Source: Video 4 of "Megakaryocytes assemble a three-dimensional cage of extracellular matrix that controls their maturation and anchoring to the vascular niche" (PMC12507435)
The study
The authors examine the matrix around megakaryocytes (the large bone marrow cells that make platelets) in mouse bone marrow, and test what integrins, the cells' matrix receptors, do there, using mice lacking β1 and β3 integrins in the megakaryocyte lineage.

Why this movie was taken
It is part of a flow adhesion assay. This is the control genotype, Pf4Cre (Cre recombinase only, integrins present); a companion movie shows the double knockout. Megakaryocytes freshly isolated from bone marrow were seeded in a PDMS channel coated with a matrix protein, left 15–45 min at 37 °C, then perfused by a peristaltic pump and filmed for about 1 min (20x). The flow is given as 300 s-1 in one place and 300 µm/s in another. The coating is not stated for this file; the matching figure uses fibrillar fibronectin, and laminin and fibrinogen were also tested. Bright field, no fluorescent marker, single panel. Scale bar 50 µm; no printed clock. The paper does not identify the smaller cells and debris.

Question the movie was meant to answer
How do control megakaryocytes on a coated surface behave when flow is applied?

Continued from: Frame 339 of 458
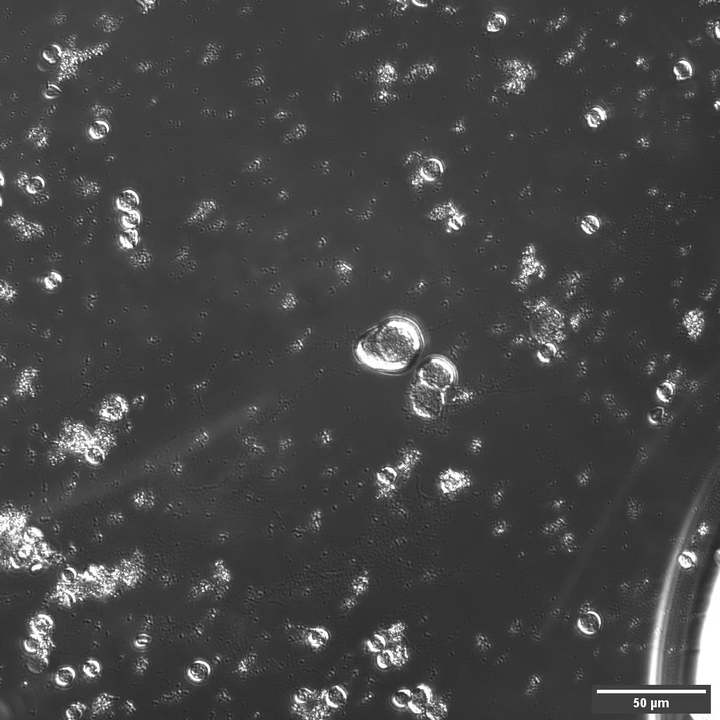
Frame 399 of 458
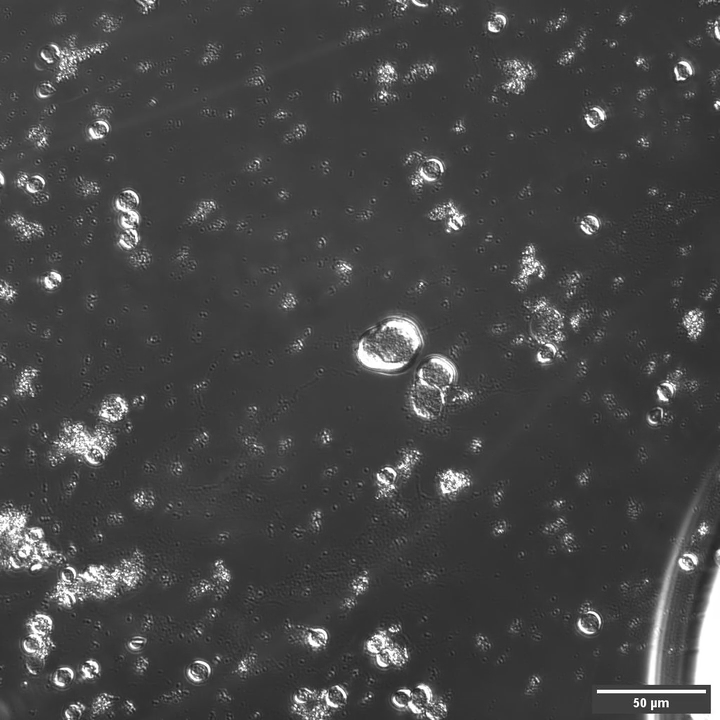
The megakaryocyte remains attached and loses its taper. It keeps the stretched shape for about 6 s, even as broad streaks of fast material pass close to the trio, then rounds up over the last 2 s or so. Its downstream tip draws in by about 1 µm and its shoulder fills out, while its upstream border, still until then, moves about 0.4 µm downstream. Both companions stay put.

As the rounding begins, granular material in the small-cell cluster below the trio collapses onto its cells within the same second, and a small cell beyond the downstream debris turns and slips about 1.5 µm in that final stretch. This suggests a shared flow pulse. Drag simply drawing out the margin is therefore an incomplete picture, since stronger drag should lengthen the taper. The cell body may instead rock or slip downstream over its base and catch up with the lobe, or its actomyosin cortex may contract; bright field cannot separate these.

A cell in the far upper cluster creeps about 3 µm, but most small cells and aggregate remnants hold, so the weakest attachments have probably already been removed.

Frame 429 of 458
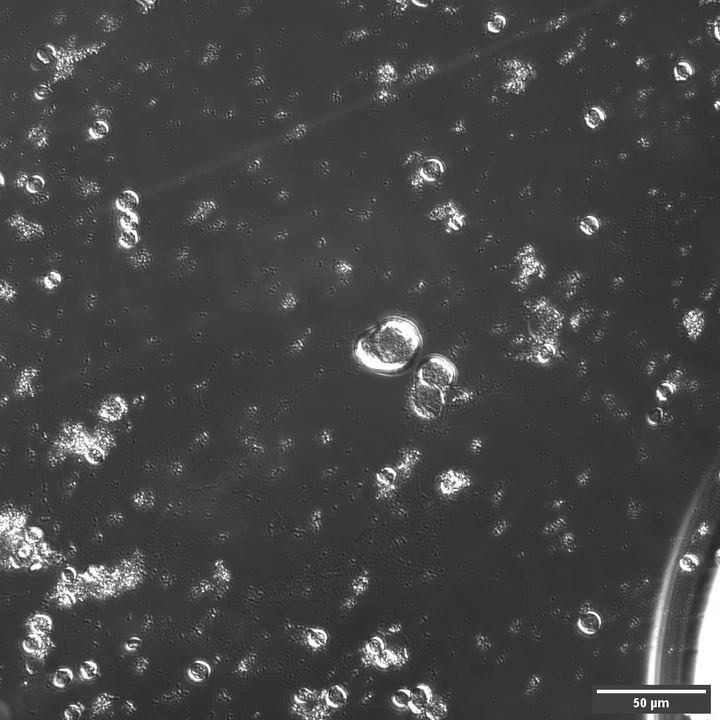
The megakaryocyte stays attached and slips a little further. Both its borders move downstream by only about 0.4–0.5 µm over roughly 4 s, and the taper partly returns. The upstream border takes most of its step in a single second, around 3 s into the interval, which fits brief slip or rocking under a transient load rather than steady actomyosin contraction, though bright field cannot exclude the latter. Its companions hold.

That step falls in about the same second as two cells at the far upper debris slip 1–2 µm downstream and a small-cell cluster below the trio rearranges its cells and granules. That again suggests a shared rise in drag. Nearby, the small cell that turned earlier turns again and shifts about 2 µm.

The surface still captures material: granular debris lodges around a small cell upstream of the megakaryocyte and remains for at least 2 s. No cell is clearly lost, so the remaining contacts mostly slip or pivot rather than fail.

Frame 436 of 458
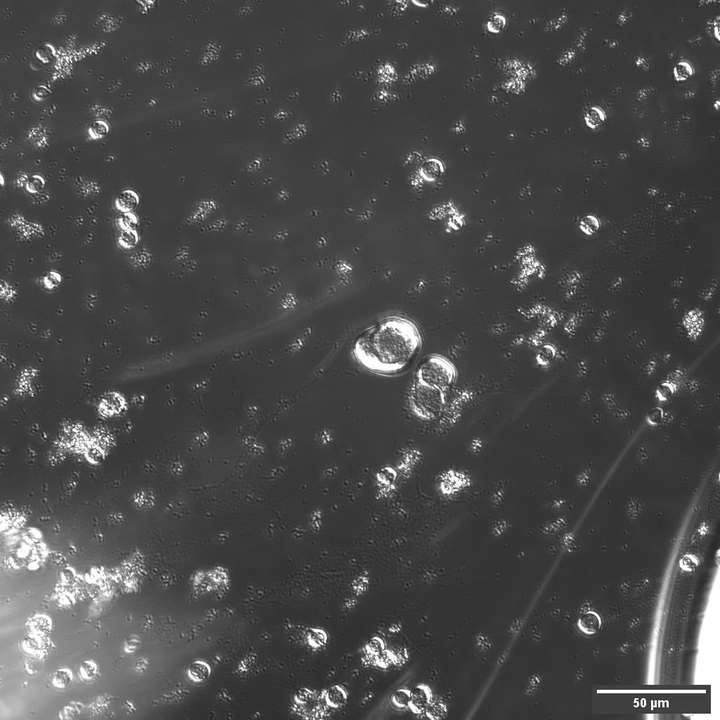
The megakaryocyte stays attached but slips another 0.5 µm or so within about 1 s, its taper largely kept, while aggregates around it are strained at the same moment. The large downstream aggregate opens gaps between its lobes and a blurred flap is drawn out from its edge. The neighbouring mass changes outline and its embedded cells look displaced. A small cell nearby is smeared by motion yet keeps its place, probably rocking on its contacts. A stronger pulse may have arrived. A diffuse glow there suggests a large out-of-focus mass overhead, which also obscures detail, so whether the clumps are breaking or only deforming cannot be told yet.

The surface and attached cells also act as traps. The debris patch upstream of the megakaryocyte, present since the start, is stripped of its centre along with the material recently lodged there, leaving an arc of granules and the small cell still in place. A fresh patch collects beside the lower companion, roughly 50 µm downstream, possibly the same material recaught. The anchored tip of the downstream aggregate also gains granules and becomes larger and more compact. Both companions hold despite this added load.

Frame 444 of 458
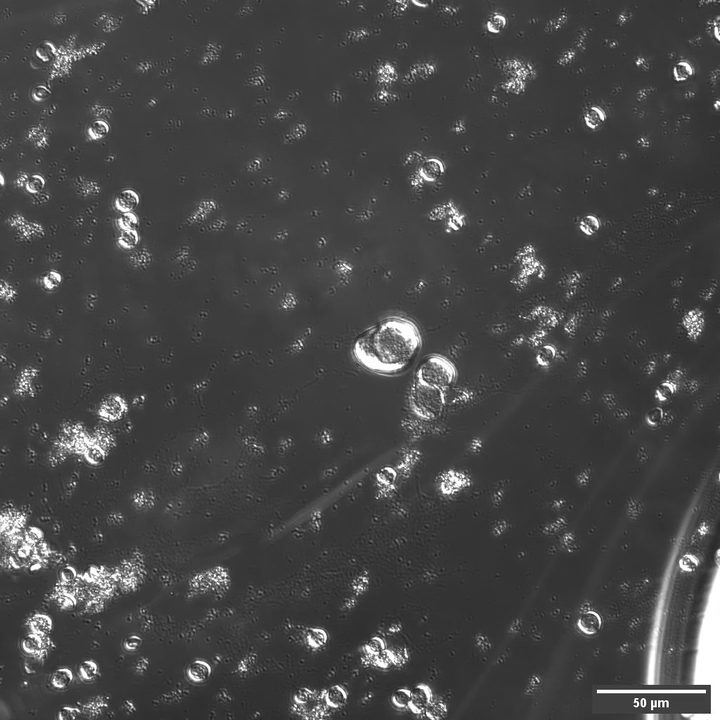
The downstream aggregates ride out the strain instead of continuing to break up, while the megakaryocyte stays anchored. Within about 1 s the gaps in the large aggregate close, its drawn-out flap settles back into a granular lobe, and embedded cells come back into view. The clump therefore mostly deformed and repacked, though glare and motion blur may have exaggerated the gaps. The overhead glow has gone, so the suspended mass has probably passed, and its disturbance of the flow may have added to the load. The small cell smeared before is now sharp in the same place, which supports rocking over retained contacts.

Debris beside the lower companion is held only partly. Much of the fresh patch is gone from the companion's upstream flank, a remnant persists, and faint granules lie just downstream of the companion, perhaps material that slipped around it. The megakaryocyte keeps its taper and both companions hold, with streaks showing that fast flow continues.

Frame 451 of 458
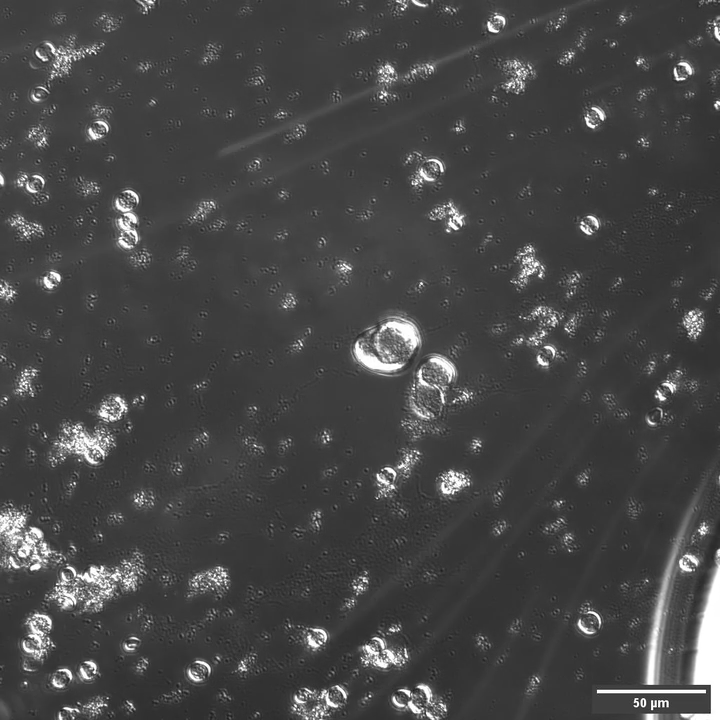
The system is holding steady. Fast flow continues without visibly breaking or moving any sizeable attachment over about 1 s, and the megakaryocyte keeps both its place and its blunt taper, with any shift below about 0.5 µm. Its companions hold too. A streak of suspended material at least 180 µm long crosses upstream of the trio, and fainter bands pass on the other side, so this stability does not come from the stream stopping.

The downstream aggregates keep their repacked shape, which supports reversible deformation over progressive break-up. The remnant beside the lower companion and the faint granules just downstream of it also stay put. That suggests those granules have lodged on the surface or in the companion's sheltered wake, rather than still slipping past. One small cell near the probable PDMS edge looks slightly more angular, perhaps a small pivot on its contacts.

The contacts left after earlier losses therefore bear the present drag, though bright field cannot show whether integrins carry it.

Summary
Megakaryocytes resist flow when their bonds to matrix, and the cytoskeleton behind those bonds, can bear fluid drag. From other work, β1 and β3 integrins provide such bonds; this movie cannot show which receptors act. Drag seems to rise early on: complete streaks lengthen from about 45–60 µm in the first seconds to over 110 µm by about 16 s (frame 121) and often near 200 µm later, if exposure and height are comparable. If 458 frames span about 1 min, the large upstream aggregate tears away by about 6 s (frame 46), leaving its tip. By about 21 s (frame 159), the main lobe that slid off the downstream aggregate is also gone. Small cells variously hold, pivot, creep or detach, sometimes in shared episodes suggesting pump pulses.

The megakaryocyte remains attached throughout but is not immobile. Both its borders end about 7 µm downstream of their starting positions, while its companions and nearby granules hardly move. The displacement begins in the first seconds and averages roughly 0.1 µm/s, but its upstream border pauses for about 13 s (frames 286–384) and then slips in small steps, some coinciding with shifts elsewhere. Its outline also changes from round to tapered, with partial, temporary rounding. The gap to its neighbour widens by about 5 µm, so by about 59 s (frame 451) it has pulled largely away.

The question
This movie answers partly. The single clear megakaryocyte is retained under flow for about a minute, without detaching or visibly spreading. Frames 1, 46, 159, 399 and 451 show both its retention and its gradual downstream displacement. Streaks in frames 159 and 451 confirm that suspended material keeps passing rapidly. The two companions also hold, but their identity is uncertain. Many small cells remain too, so retention is not specific to megakaryocytes. In the companion knockout movie, the one clearly large cell is gone by the second distinct image while many small cells remain, which fits a need for integrins, but that compares one cell per genotype. In other work, platelets lacking β1 and β3 integrins hardly adhered to fibrillar fibronectin at a wall shear rate of 300 s-1 [PMC12396298]. One cell gives no adhesion rate, the coating is unstated, and streaks without a known exposure cannot settle the flow rate.

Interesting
1. The megakaryocyte creeps away from its fixed companions. Its contacts may turn over under load, or it may slowly roll or tilt. I am confident of the displacement, not the mechanism. Interference reflection or TIRF imaging of talin, with integrin blocking and flow-stop tests, could separate these.

2. From about frame 151, and clearly by frame 451, a rounded granular core sits beside a clearer downstream lobe. This could be a bleb, flow-displaced cytoplasm, a protrusion or a tilted cell; an overlapping second cell is also possible. I am moderately sure of the lobe, unsure of its nature. Membrane, nuclear and actin labels in 3D, with blebbistatin and stopped flow, would test this.

3. Aggregates leave anchored tips, draw out strands and later deform and repack. Released DNA or matrix fibres might bind them. The mechanics are fairly clear; their composition is a guess. DNA and fibronectin staining, then DNase treatment before flow, would test it.

